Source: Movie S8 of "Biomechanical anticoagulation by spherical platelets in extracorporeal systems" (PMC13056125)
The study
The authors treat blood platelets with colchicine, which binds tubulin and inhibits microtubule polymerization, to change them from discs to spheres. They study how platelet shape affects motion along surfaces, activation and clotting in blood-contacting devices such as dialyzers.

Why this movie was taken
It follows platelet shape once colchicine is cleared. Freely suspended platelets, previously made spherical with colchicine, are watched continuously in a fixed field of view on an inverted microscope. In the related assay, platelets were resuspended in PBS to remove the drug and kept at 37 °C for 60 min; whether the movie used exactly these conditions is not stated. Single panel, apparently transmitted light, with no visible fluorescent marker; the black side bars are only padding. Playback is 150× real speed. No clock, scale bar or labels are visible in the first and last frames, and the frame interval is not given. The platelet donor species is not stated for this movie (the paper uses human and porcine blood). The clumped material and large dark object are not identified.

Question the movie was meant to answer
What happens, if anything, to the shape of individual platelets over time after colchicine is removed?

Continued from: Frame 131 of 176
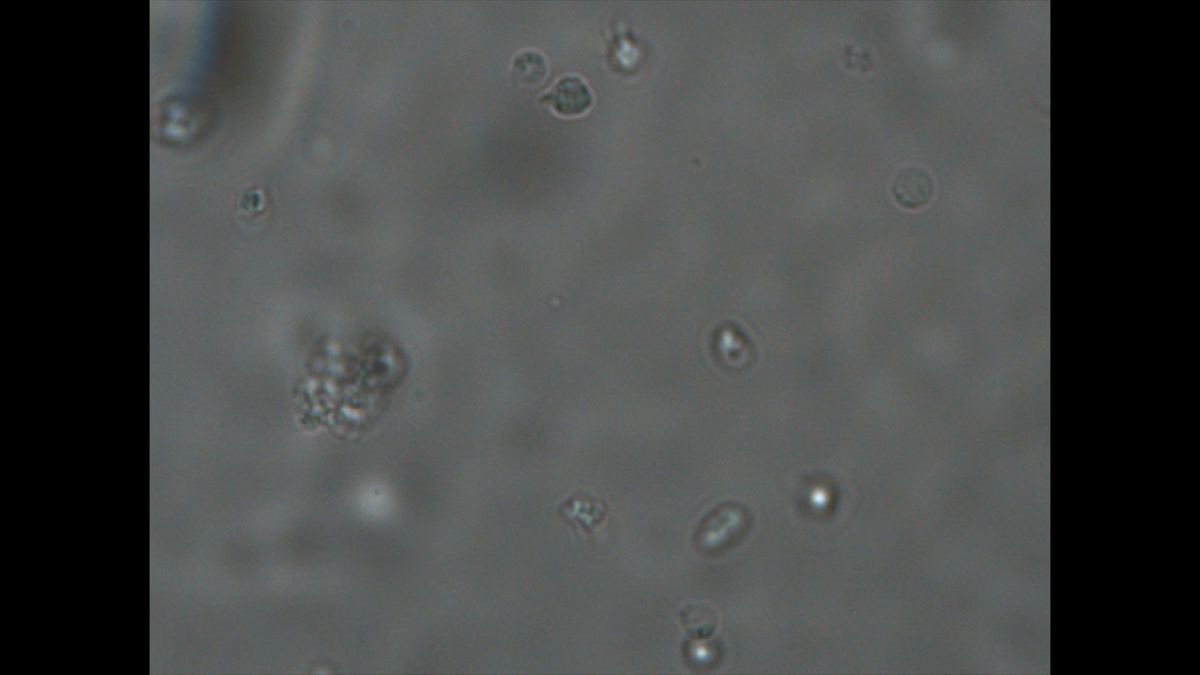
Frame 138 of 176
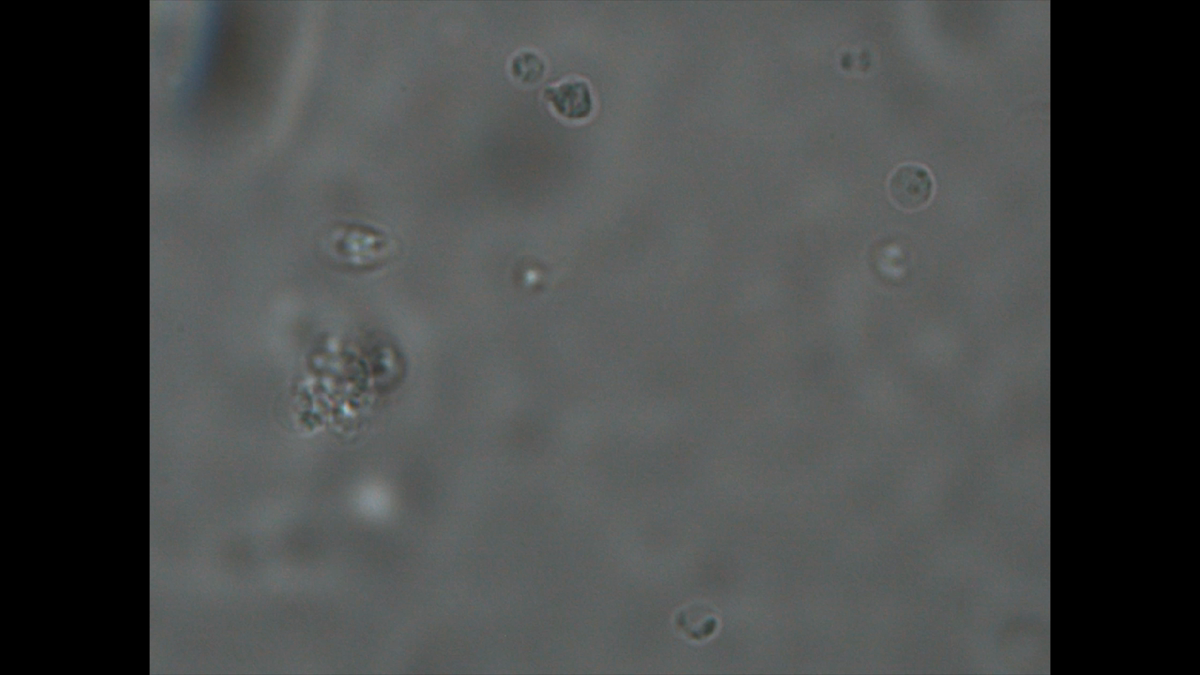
The platelet near the top is drawing its process back into the body, still without flattening. In the first new picture the process still reaches toward the underside of its neighbour and ends in a faint knob; in the next it has shortened into a broad, pointed corner, leaving the cell roughly wedge-shaped. Cortical contraction probably pulled it in as its actin core shortened or came apart, although a roll could foreshorten it. A rebuilt marginal band should favour a smooth, curved rim, not this corner.

The bottom platelet is clear of the bright cell, so that overlap was passing contact at most. Its outline goes from slightly knobby to nearly round, with dark contents now gathered along the lower rim. Rotation or focus could explain this as well as granule movement. The neighbour and the large platelet to the right stay round. The top-right cell is again two-lobed, but its lobes now lie side by side where they used to be stacked, so it has turned about a quarter-circle and is only loosely held.

The passing cells have been replaced by others, including a many-lobed one with trailing processes, a smooth oval one beside it and, later, a lens-shaped one above the clump. The smooth oval and lens-shaped cells could be tilted discs, but without a followed history they cannot show recovery.

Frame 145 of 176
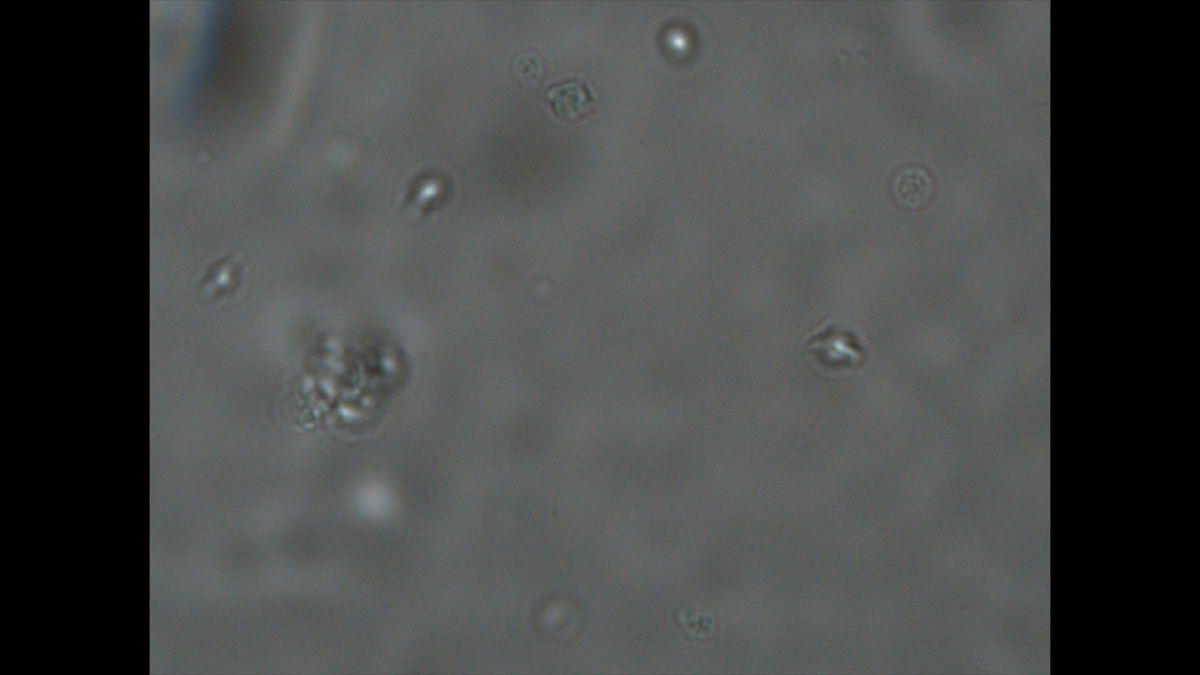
The platelet near the top appears to have exchanged its single broad corner for several short points, but the focal plane shifts at the same moment, so the change may be partly optical. In the next picture the wedge gives way to a star-like outline, and then to a roughly square body with fine spikes at its corners and upper edge. Small actin bundles at several sites could hold these points out. Every persistent cell pales at this step, and the bright rim of the large right-hand platelet turns dark around a brighter interior. Some spikes may therefore have existed earlier and only now come into view. A smooth disc is still not seen.

The large platelet to the right keeps a round outline and the neighbour shows no narrow profile; their fading is not evidence of granule release. The bottom platelet looks knobby and the top-right cell is barely visible, so neither shape can be judged securely.

The lens-shaped cell has gone, leaving its possible disc form untested. Among the newcomers, one to the right has an irregular body with pointed processes and two nearer the clump are spindle-like, suggesting activation, but their earlier shapes are unknown.

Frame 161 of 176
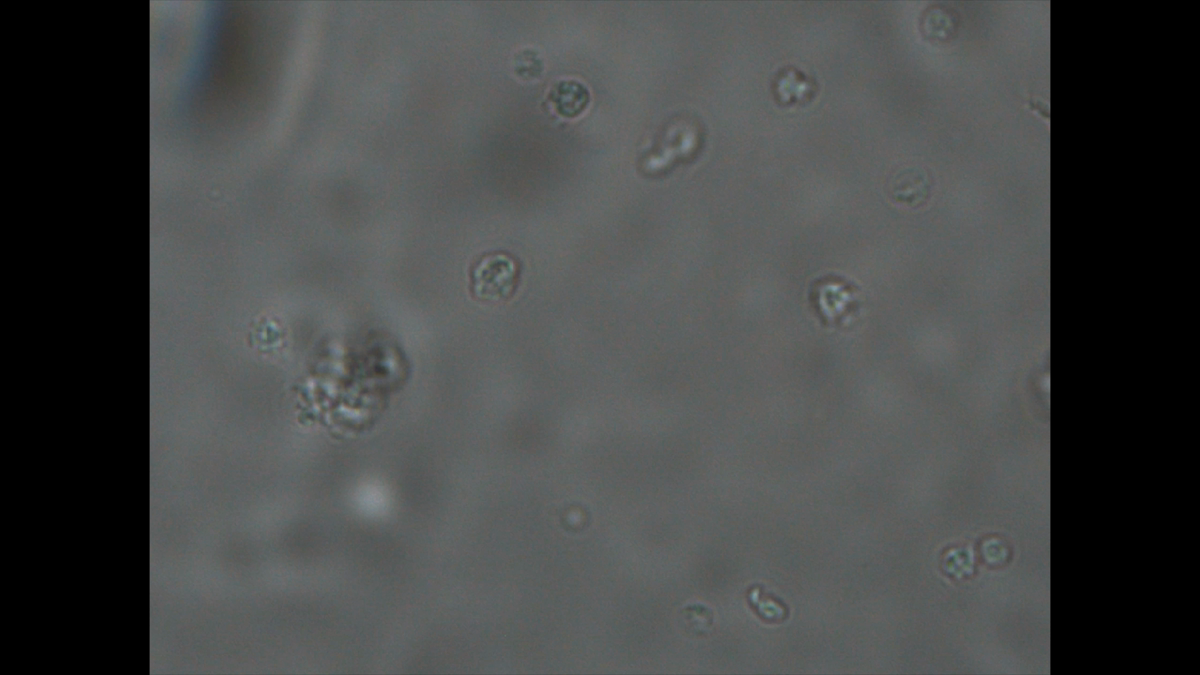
The platelet near the top ends this stretch nearly round, so the square, spiky form was not a step toward a disc. It is first compact and angular, then rounder, then pointed once more with a fine process, and finally almost circular, with only small knobs left on its lower side and the edge away from the large right-hand platelet. Actin bundles may still be forming and collapsing under cortical tension. However, the followed cells stay out of best focus for most of this time, so their fine points are less certain than before, and rolling could hide some processes. The cell's interior only begins to sharpen again at the end.

The neighbour, the large platelet to the right and the bottom platelet are too pale for their edges to be judged closely, but none shows a narrow disc profile. The large platelet's granules still rearrange from picture to picture, so it is probably still turning. The two-lobed cell at the top right can no longer be followed; the round cell now there is probably a newcomer, not a recovered form.

Most newcomers are round and granular, some paired, one bent and one narrow at the field edge. The narrow one could be an edge-on disc, but has no followed history. Cells beside the clump still come and go.

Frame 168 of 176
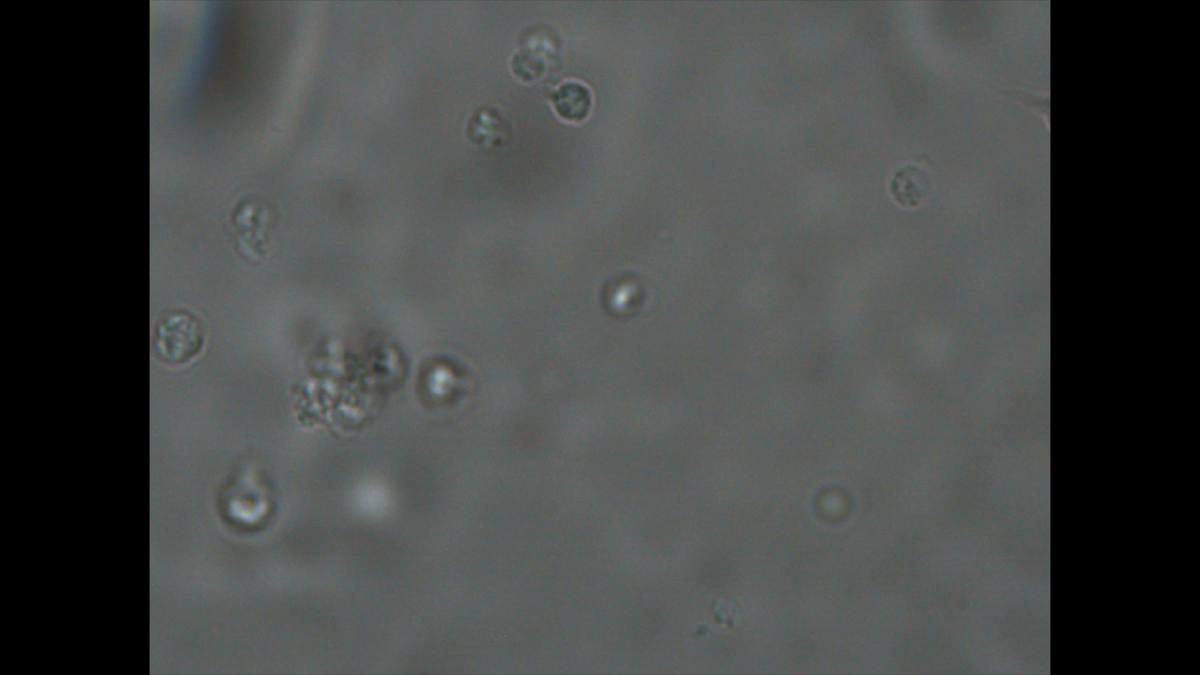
The platelet near the top stays rounded and still has not flattened. It starts compact with small knobs. In one picture a dark, granular body lies against its side below the neighbour; in the next that body is gone and only a short process points toward the neighbour. The body was probably a passing platelet in brief contact, perhaps the cell now lying nearby, though a large bleb cannot be excluded. The remaining process fits local actin protrusion or a leftover tether.

The bottom platelet ends its long stay. Two bright, out-of-focus cells crowd against it, and in the next picture only a few faint granules lie near its place. The visitors may have knocked it loose or out of the focal plane, or it may have broken up; the frames cannot decide.

The neighbour is now overlapped by a pale cell, so its outline is less certain. The large platelet to the right is back in focus and still round, with a tiny knob at its upper edge, either a small protrusion or a passing fragment. The narrow cell at the field edge, which I thought might be an edge-on disc, now shows a long tapering process there; if it is the same cell, filopodial extension or tethering is likelier. Tailed and lens-shaped newcomers have no followed history, so disc recovery remains unproven.

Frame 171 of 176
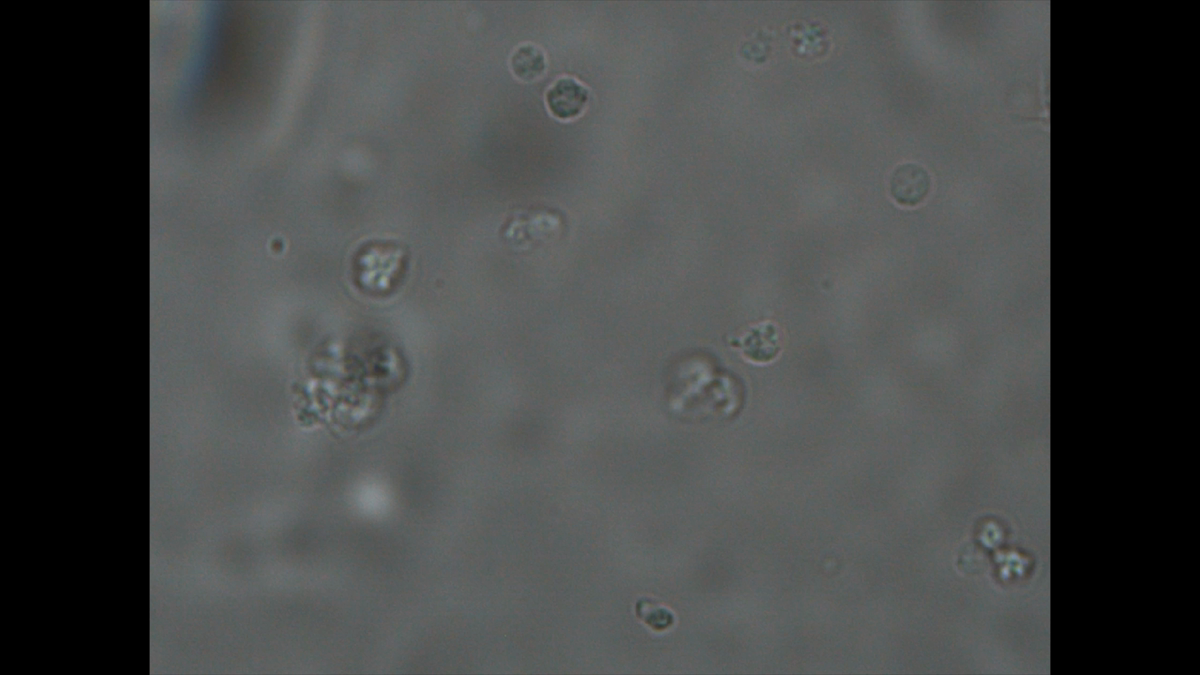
The platelet near the top has lost its process toward the neighbour and is compact again, with a faintly angular rim, so it remains in its protrude-and-retract cycle and has not flattened. Cortical contraction probably drew the process in, or a leftover tether released, although the body has also shifted slightly and may have rolled. All of this appears in a single refresh.

The neighbour is round now that the pale cell has gone, so that overlap left no lasting attachment. The dark body beside it has left too, which fits a passing platelet. The large platelet to the right stays smooth and circular without its tiny knob, which was a brief protrusion or a fragment. Its fainter granules again suggest focus or rotation.

The bottom platelet's faint granules are gone from their place. A small cell nearby, with a clear, rounded lobe beside a dark body, may be a bleb-bearing or paired platelet, but I cannot link the two. One newcomer bears a knobby process and others are grouped; their histories are unknown, so none shows disc recovery.

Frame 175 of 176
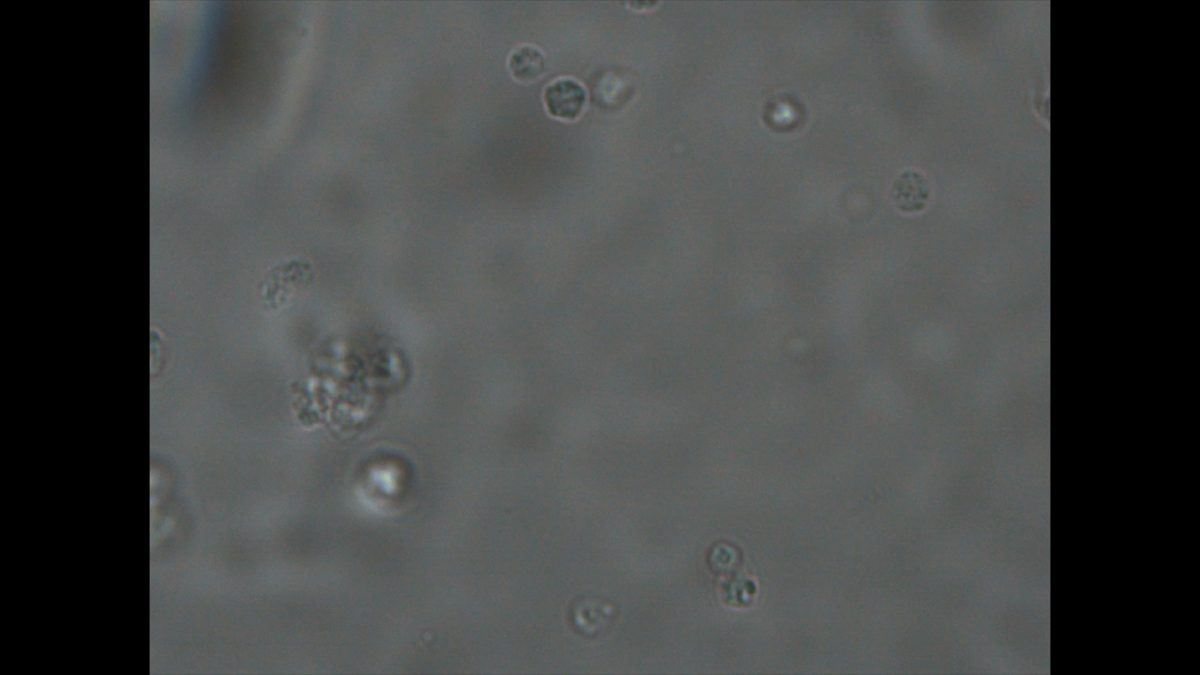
The platelet near the top still fails to flatten as the movie nears its end. In a single refresh its faintly angular rim becomes a five-sided outline with blunt corners and no long process. Uneven cortical tension or small attachments probably hold these corners. A pale cell now lies against its side, but contact alone does not show adhesion.

The neighbour stays round. The large platelet to the right has distinct granules again, in yet another arrangement, supporting rotation over granule loss. It has shifted by a small fraction of its width and looks a little narrower, by roughly a tenth, too slightly and briefly to count as a tilted disc. The clump stays while most loose cells are replaced; the new curved, granular cell above it and the touching pair lower down have no followed history.

Across the movie, the followed platelets protrude, retract and round up without lasting disc recovery. The large platelet turned repeatedly without showing a thin profile, so it was probably a sphere and not a disc that happened to stay face-on; for the others that possibility remains. Tubulin still bound by colchicine, and so no marginal band, could explain the failure to flatten, but microtubules are unlabelled and this is a guess.

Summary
A resting platelet stays flat because a microtubule coil, the marginal band, pushes outward against a contractile cortex. Colchicine blocks tubulin polymerization, so the band is lost and the cell rounds up. Recovery requires free tubulin to build a new band. A new picture arrives only every three or four frames, giving 53 distinct pictures. If the file plays at 25–30 frames per second, 150× speed puts them 17–20 s apart and the whole movie at about 15–18 min.

At frame 1 most in-focus platelets were round and granular. The platelet near the top then cycled between shapes: it turned angular (8), rounded (28), reached toward its neighbour (68), became lens-shaped (91) and rounded again (111). It later bore a blunt process (128), looked square and spiky while out of best focus (145), and was nearly round (161) and five-sided (175). Actin protrusion and cortical contraction probably drove this, with rolling a possible contributor. Its neighbour stayed broadly round. The large right-hand platelet stayed almost circular while its granules rearranged in every picture. The bottom platelet alternated between knobby and round until two cells crowded it (165) and it was lost (168). Other cells came and went, some bearing processes.

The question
The supplement's legend describes this movie as recovery from sphere to disc. The platelets that can be followed do not show it: two stayed broadly round (frames 1, 68, 128, 175), the top platelet repeatedly protruded and rounded up, and the bottom one did so less strongly. The large platelet is the best case. Its length exceeded its width by no more than about 2% in most well-focused pictures to frame 138, and by at most 7%, while it apparently tumbled. It was therefore probably a true sphere and not a face-on disc.

Among in-focus passing cells, outlines were slightly less round after frame 90 (median length-to-width ratio 1.25) than before (1.17), and smooth ovals appeared (125, 135). Some may be recovered discs tilted to the view. The later set also includes pairs and tailed cells, and none has a known history, so recovery in unfollowed cells is neither shown nor excluded.

Only about four cells could be followed, microtubules were unlabelled, the drug-free interval is unknown, and no untreated control was filmed this way. In the related assay cells were held 60 min, probably longer than this movie, so recovery could also come later.

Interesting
1. The top platelet made and lost processes repeatedly (frames 8–175), often between one picture and the next, while nearby platelets stayed round. This could mean actin remodelling continues without a marginal band, and that activation or attachment differs between cells. I am confident of the outline changes outside the defocused stretch (141–161), but only moderately of the cause. Live actin labelling, cytochalasin or myosin inhibition, and P-selectin staining would test it.

2. Platelet microtubules grow at about 7.7 µm per minute (PMC11285727), so one turn around a 3 µm platelet would need little more than a minute. If tubulin were free, growth speed alone should not prevent recovery here; a blocked tubulin pool or failed bundling is likelier, but this is a guess. Colchicine acts irreversibly in HeLa cells (PMC8100514), yet the β1-tubulin of platelets has a divergent drug site (PMC10216767). Tubulin staining after washout, with nocodazole or cold as reversible controls, would test it.

3. Tailed or spiky cells are not confined to late frames: the small platelet had a long process at frame 8 and tailed visitors passed at 31, 65, 121 and 128. A rise in activation with time is therefore unproven. Counting shapes in many fields, with untreated and vehicle controls, would separate activation from recovery.

